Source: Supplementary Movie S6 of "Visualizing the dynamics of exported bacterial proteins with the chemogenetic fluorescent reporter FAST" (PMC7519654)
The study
The authors fuse FAST, a small protein tag that lights up when it binds an added dye (fluorogen), to bacterial surface proteins and follow the tagged proteins in live bacteria by microscopy.

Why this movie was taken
It is part of a set in which bacteria are exposed to drugs that interfere with cell wall synthesis. Escherichia coli MG1655 carrying a plasmid for intimin-FAST (the outer-membrane anchoring part of intimin fused to FAST) are on an LB gel pad with 20 µM HBR-3,5DM, a membrane-permeant fluorogen, and 100 µg/mL mecillinam, which inhibits the peptidoglycan enzyme PBP2. Bacteria came from a late exponential culture. Left panel: TIRF fluorescence (green), reporting intimin-FAST within about 200 nm of the coverslip, so not the whole cell outline. Right panel: brightfield of the same field, reconstructed from a z-stack, with cells bright on grey. Frames are 3 min apart; the printed clock (h:min) runs from 00:00 to 02:24. Scale bar 5 µm.

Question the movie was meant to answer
How do cell shape and the distribution of the intimin-FAST signal behave over time under this mecillinam dose?

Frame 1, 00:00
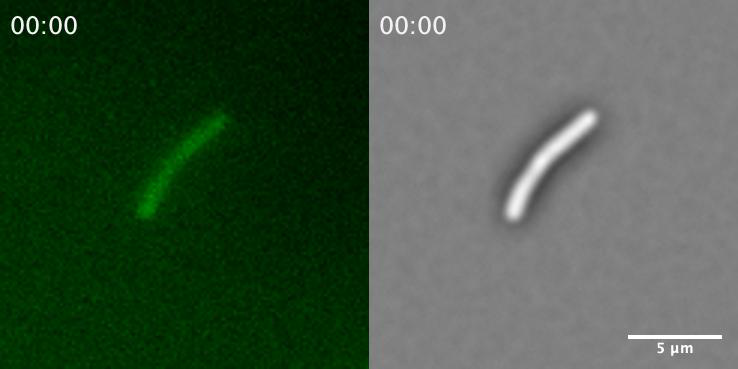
This Escherichia coli cell is still a rod, with a wall built before mecillinam could remodel it. Its shape is held by peptidoglycan, a stress-bearing mesh under the outer membrane. In normal growth, the Rod complex (MreB, RodA, PBP2 and partners) inserts new strands along the side wall so the cell lengthens at constant width, while FtsZ and PBP3 build the septum. Mecillinam blocks the PBP2 transpeptidase. In other work, rods then lose width control and round up over generations as mass keeps accumulating, and division often fails; the movie asks whether that happens here.

The cell is about 7 µm long, even in width, with rounded poles and a gentle bend. No clear constriction is visible, so it is probably a long predivisional cell or a mild filament; the bend's cause cannot be told from one frame.

The intimin anchor should sit as a β-barrel in the outer membrane, carrying FAST. HBR-3,5DM crosses membranes, so it could also light any FAST still inside. The intimin-FAST signal is dim and runs along the whole rod, slightly stronger toward one pole, although uneven background there makes that gradient uncertain. TIRF samples only the envelope facing the coverslip, so later rounding could shrink the lit contact area without protein loss.

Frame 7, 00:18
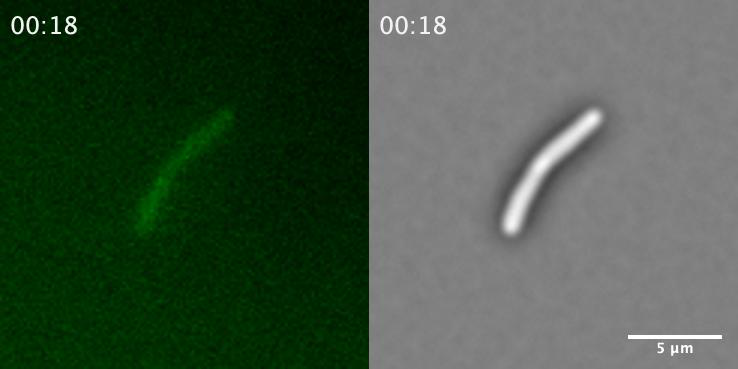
The cell is still growing as a rod: mecillinam has neither stopped envelope expansion nor visibly rounded it. Length rises steadily by about an eighth, from roughly 7.3 to 8.2 µm, while width changes by a few percent at most, within the blur of the outline, and no constriction appears. Side-wall material is therefore probably still being added. Possible sources are remaining Rod-complex activity while the drug takes hold, bifunctional PBPs, which mecillinam largely spares, or preseptal synthesis guided by FtsZ. The preexisting wall also still provides a rod-shaped template, so width may lag behind PBP2 inhibition.

The mid-cell bend becomes slightly sharper as the arms lengthen. Uneven wall growth or friction with the pad could cause this; pole displacement alone does not locate the insertion sites.

Intimin-FAST falls to about half its starting level within 9–12 min, then stays faint along the whole rod, without a patch or septal band. That drop far outpaces dilution by growth, so bleaching or a focus change is more likely than protein loss.

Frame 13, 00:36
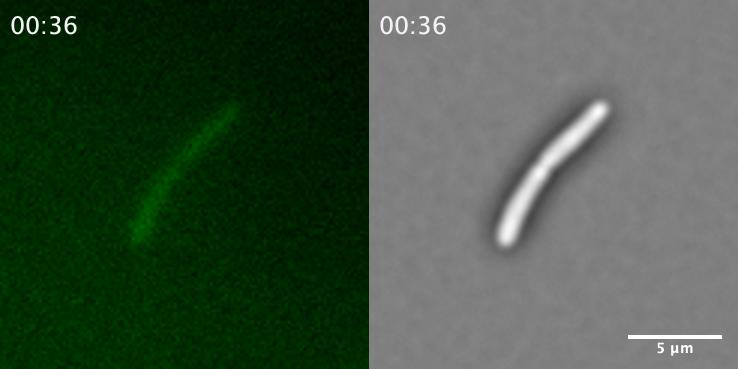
The cell keeps lengthening and now shows what may be the start of division. It gains another seventh or so, reaching about 9.4 µm at nearly the earlier relative rate. Wall expansion therefore continues, but the movie cannot say whether residual PBP2 activity, bifunctional PBPs or preseptal synthesis supports it. Width is creeping up as well: the arm that was slightly thicker from the start has gained roughly a tenth since 00:03, the rest of the rod less. That could be an early loss of width control, but it is still close to the resolution limit.

By 00:36 the envelope narrows slightly near mid-cell, faintly foreshadowed one frame earlier. This is probably early constriction: FtsZ recruits the divisome there, and its transpeptidase, PBP3, is not mecillinam's main target. Such a shallow notch could also be a local bend or focus effect, so deepening is needed to confirm it.

The bend sharpened earlier but now eases as the arms align more closely. Faster wall growth on the inner side or slippage on the pad could both straighten it.

Intimin-FAST remains faint along both arms, with no resolvable enrichment or gap at the notch.

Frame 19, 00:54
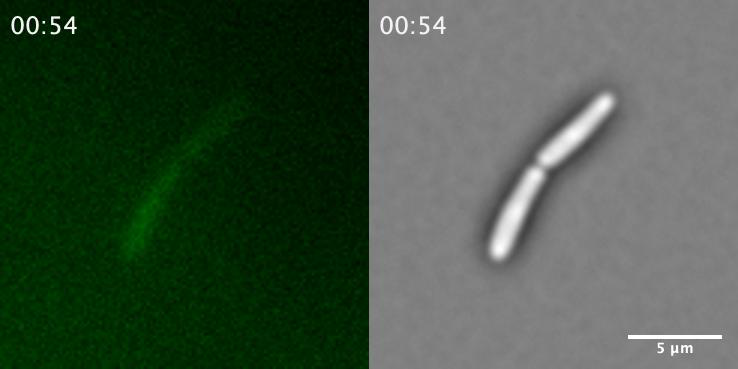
The cell is dividing despite mecillinam, which confirms that the shallow notch at 00:36 was a constriction. The furrow deepens quickly until about 00:45, then changes little, leaving two nearly equal halves of about 5.4 µm joined end to end with rounded new poles. FtsZ and PBP3-dependent septal synthesis are therefore probably still working, while amidases split the shared wall. Brightfield cannot show whether the membranes have fully sealed or the daughters have separated.

Both halves also keep elongating, bringing total length to nearly 11 µm, and width control is already weakening. Each half now has a thicker portion, about 0.9 µm across, next to a portion still about 0.75 µm, close to the founder's width. The contrast lies within one cell and builds up over several frames, so a focus shift of the whole field cannot explain it, although a slight tilt could exaggerate it. Side wall added since the drug arrived is a likely source of the extra width, while inherited wall still holds both halves near a rod.

The angle between the halves barely changes, so they push apart against the pad without buckling.

Intimin-FAST stays faint, especially in the half that was already dimmer, where bleaching or poorer coverslip contact could contribute. It shows no consistent septal enrichment or gap.

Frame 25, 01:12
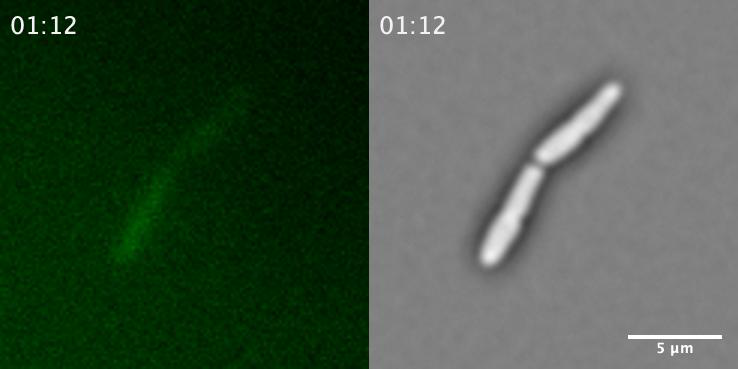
The daughters go on losing even width, although both are still elongated rods. Each lengthens by 7–10%, to about 5.9 µm, while the thick part seen in each at 00:54 fills out to about 1.05–1.1 µm and the slim part stays near 0.75–0.9 µm. More of the growth is therefore going into girth. This fits PBP2 inhibition taking hold: without Rod-complex insertion keeping the circumference even, turgor and less ordered synthesis could widen newer or more remodelled wall while other wall stays narrow.

The thick part does not follow pole age at this stage. In one daughter it lies toward the founder's old pole; in the other it lies toward the new pole, and that cell tapers toward its old one. Local differences in wall composition or surface contact could decide where widening starts.

At 01:09–01:12 a shoulder appears near the middle of each daughter, where the thick part meets the slim one. These could be early constrictions or simply the edge of the swelling; deepening would distinguish them.

The daughters still touch end to end across a narrow junction, so full separation remains unproven.

Intimin-FAST stays faint along both cells, brighter in the same daughter, and does not clearly concentrate at the uneven regions or the junction.

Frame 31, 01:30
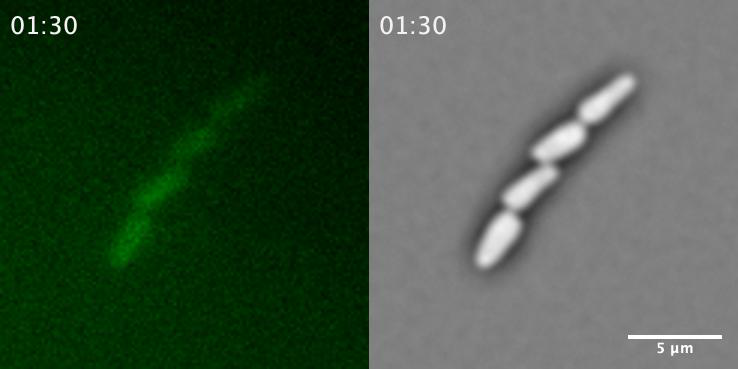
Both daughters have divided again, giving four cells about 3–3.5 µm long. The shoulders at 01:12 were therefore early constrictions, which deepen together and leave distinct bodies by about 01:24, so septal synthesis still appears to work under mecillinam.

Each cell is now a wedge or pear, broad at its newest pole and narrower at its older one, because the latest septa cut across the wider region. In other work, polar wall in E. coli takes up almost no new material (PMC4460556), so a pole probably keeps roughly the width at which it was made. The two outer cells' narrow poles come from the founder, before treatment; the inner cells' narrow poles were made at the first division, after the drug was added but while the cell was still slim. Side wall built with little PBP2 activity has meanwhile widened.

From 01:27 the inner two cells pivot and their narrow poles slip past each other, strongly suggesting that the first division has fully separated. Daughters of untreated E. coli on agar also slide side by side (PMC2818839), so this movement need not be a drug effect.

Intimin-FAST brightens from about 01:24, mostly in the already brighter pair, and by 01:30 dips at junctions. Closer coverslip contact, focus or new protein could explain the rise. Curved poles leaving the TIRF zone probably cause the dips, without implying polar exclusion.

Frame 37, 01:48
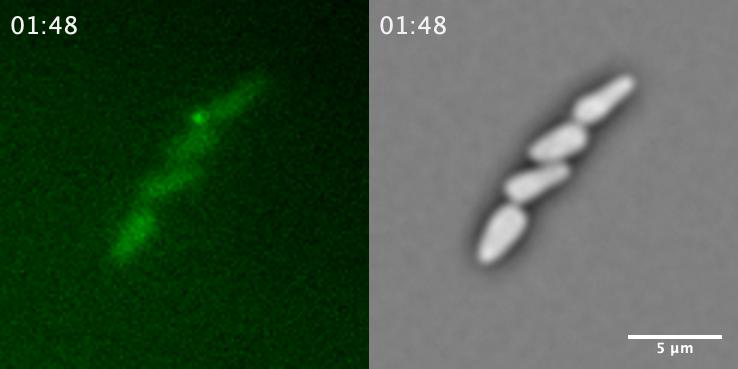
The four cells are now putting growth more into width than length: each gains at most about 0.2 µm in length, while the broad ends widen by roughly 7–16% and the older poles stay narrow. The lowest cell shows this best, swelling toward a teardrop and gaining about twice as large a fraction of its volume as the second cell from the bottom, if the cells are round in cross-section. This supports the earlier reading that side wall made with little PBP2 activity yields to turgor, while older polar wall keeps its former width. No new constriction is visible.

The row itself shortens slightly, by about 0.35 µm tip to tip, as the inner two cells pivot and their narrow poles overlap further. Growth pushing along the row would lengthen it, so the sliding probably also involves forces that draw cells alongside each other. In other work, stronger adhesion at old poles creates such tension on surfaces and drives daughters to rearrange (PMC5856753).

Diffuse intimin-FAST brightens, now clearly in the formerly dim pair too, consistent with new protein, dye access or closer coverslip contact. A compact focus appears abruptly at 01:36 beside the junction of that pair, drifts by only about 0.2 µm and loses about a third of its brightness by 01:48. It lies at or just outside the envelope, so a shed outer-membrane vesicle, a local protein cluster or a fluorogen particle are all possible; it does not establish polar recruitment.

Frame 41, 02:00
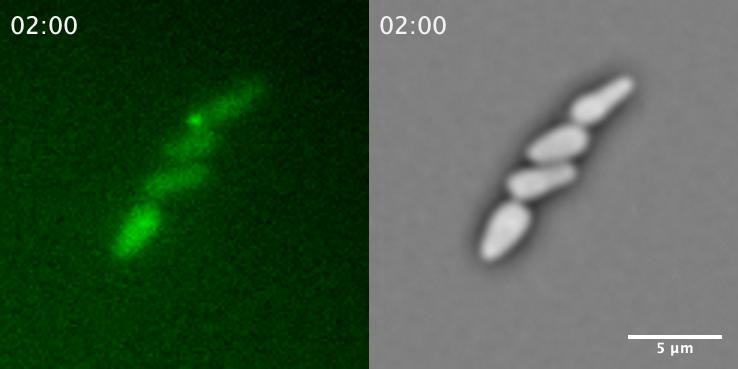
The four cells keep widening more than they lengthen, so turgor and continued wall synthesis are probably still expanding the newer side wall while the narrow older poles resist. The lowest cell's teardrop fills out to about 1.6 µm across. The uppermost cell and the second from the bottom become bowling-pin shaped: a broad body steps down to a neck of about 0.8 µm that runs on to the old pole without a narrower point. That step fits a boundary between slim older wall and newer, wider wall better than a constriction, which should leave the cell narrower at the notch than on either side.

The inner two cells keep rotating and sliding past each other, while the row shortens by a further 0.3 µm. Crowding alone would tend to push the ends apart, so adhesion or surface forces that pull the cells together probably help.

Intimin-FAST rises strongly in the lowest cell, by about two thirds and mostly after 01:54, and only by about 15–25% in the others. A field-wide focus or illumination change could account for some of the shared rise but not for the difference; flatter coverslip contact, more reporter or better dye entry could explain the lowest cell. Its signal remains diffuse.

The focus brightens again before dimming, so its earlier weakening was not steady loss. It shifts slightly as the adjacent broad pole swells, suggesting attachment or pushing.

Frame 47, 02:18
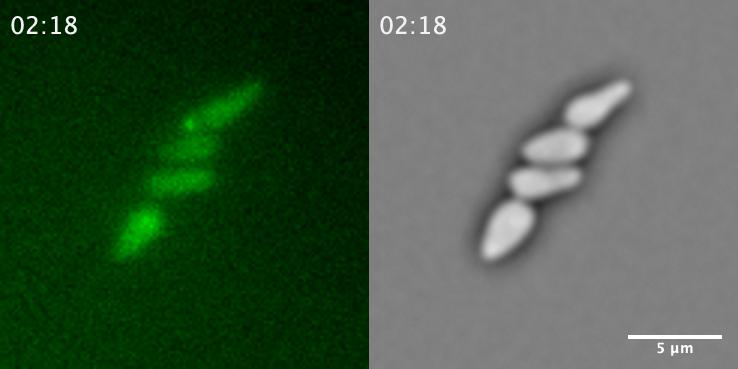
All four cells continue to swell along their newer side wall while the older poles stay narrow, so envelope growth persists without good width control. The lowest cell broadens most clearly, to nearly 1.8 µm. The uppermost cell's body fills out behind its thin old pole, and no cell divides. Its neck shows no local narrowing, favouring a boundary between older and newer wall. The second cell from the bottom develops a faint notch on the side facing its neighbour, but its neck keeps its width of about 0.8 µm and is not narrower than the stretch leading to the old pole. Swelling of the broad end beside a stable neck could make such a notch, so an early constriction is possible but unproven.

The inner two cells rotate until they lie nearly parallel, side by side and across the row, and the row shortens by another 0.3 µm tip to tip. The outer cells therefore move closer together even as all four grow. Adhesion or surface forces between cells and pad fit this better than neighbours simply pushing outward.

Intimin-FAST increases by roughly 40% in the uppermost cell, mainly after 02:06, and by about a quarter in the second from the bottom. The lowest cell stops brightening, and its signal favours the broad end. Its tapered pole may curve out of the TIRF zone, so this need not mean protein redistribution.

The compact focus moves outward with the swelling pole and fades by 02:18, consistent with attachment or pushing.

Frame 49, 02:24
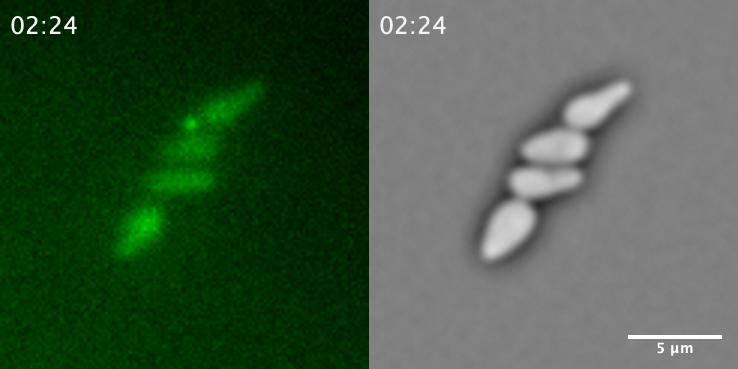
The four cells change little in these last six minutes: the lowest cell's broad end widens very slightly, and the tapered old poles persist. No cell divides or visibly lyses, so the envelope still bears turgor even though width control is failing. The second cell from the bottom has a slightly sharper notch on one side, but its neck has not become narrower overall, so an early constriction stays possible while a tilt, contact with its neighbour or the swelling beside it could look similar. The row has stopped shortening and the inner cells lie almost parallel.

Over the whole movie, mecillinam permits two rounds of division while rods become pears, not full spheres. Width rises gradually, from about 0.7 µm to as much as 1.8 µm in the lowest cell. This fits progressive dilution of the original side wall around long-lasting poles, only two of which predate the drug.

Intimin-FAST remains diffuse and dims slightly in several cells, probably through focus or bleaching. The compact focus brightens again at 02:21, then weakens but remains, so its fading at 02:18 was fluctuation rather than loss. Its identity remains unresolved.

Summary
Escherichia coli holds its rod shape with peptidoglycan: the Rod complex, including PBP2, extends the side wall at constant width, while FtsZ and PBP3 build septa. Mecillinam blocks PBP2, but inherited wall delays the effect. The founder cell lengthens from about 7.3 to 9.4 µm, constricts at mid-cell from 00:36, and forms two halves of about 5.4 µm by 00:54. Width creeps up throughout and is clearly uneven by 00:54, when parts of each half reach about 0.9 µm against roughly 0.75 µm elsewhere. Both halves divide again by 01:24–01:30, so septal synthesis probably still works. The four resulting cells are pears, broad at the newest pole and narrow at the older one. Until 02:24 they widen more than they lengthen, the lowest to about 1.8 µm, probably because turgor expands newer side wall while polar wall resists. No further division completes, and none visibly lyses. The inner two cells rotate and slide side by side while the row shortens by about 1 µm, so forces drawing cells together probably act besides growth. Intimin-FAST halves early, brightens unevenly from 01:24, and stays largely diffuse.

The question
Partly answered. The shape response is clear: the lineage remains rod-like through 00:54 but is already widening, forms pears by 01:30, and swells through 02:24 without becoming full spheres. The intimin-FAST answer is weaker. Signal spreads along the cells throughout, with no consistent septal or polar enrichment; one compact focus beside a junction from 01:36 is the exception. Dim tapered poles and junctions may simply curve out of the TIRF zone, and bleaching, focus, coverslip contact and dye access confound brightness. The companion movies help. At 1 µg/mL mecillinam, three shorter founders widen into ovals before dividing, and intimin-FAST again dims early and brightens late, so that time course is not special to this dose. Untreated microcolonies keep their rod shape, which supports a drug effect, but they came from stationary culture and are not a matched control. One founder cannot show how typical this lineage is.

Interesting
1. Older poles stay narrow while neighbouring wall swells, so each cell's shape may record the age of its wall. The shape difference is certain; the explanation is likely but incomplete, because at 00:54–01:12 one daughter was thicker toward its old pole. Pulse-chase labelling with fluorescent D-amino acids would test it: label given before mecillinam should remain only in the two outer cells' founder poles, and a second label given during the first division should mark the inner cells' narrow poles.

2. After two divisions, no cell completes another during the last 54 minutes, although the second round followed the first by roughly 40 minutes. Size makes this less surprising. If cells are round in cross-section, the first division began at about 4 µm³ and the second at about 3.6 µm³ per cell. By 02:24 three cells hold only 2.4–3.1 µm³, and total volume growth has slowed, its doubling time going from about 50 to 75 minutes. Only the lowest cell, at about 5.4 µm³, looks overdue. A wider cell may need more FtsZ to close a ring; confidence is low. FtsZ imaging, longer recording and untreated controls would test this. Extra FtsQAZ raises the frequency of mecillinam-resistant survivors in MG1655, but FtsZ overproduction alone is not enough for resistance (PMC5549755).

3. The compact focus appears abruptly, fluctuates and moves with a swelling pole. It could be an outer-membrane vesicle, a protein cluster or a fluorogen particle; confidence in any one is low. Similar foci appear in untreated intimin-FAST microcolonies with the same fluorogen, so mecillinam is not required. Outer-membrane proteins are largely immobile in other work, and old porin ends up at the poles (PMC11912417), so a cluster is plausible. A membrane dye, photobleaching recovery and a fluorogen-only control without FAST would separate these.

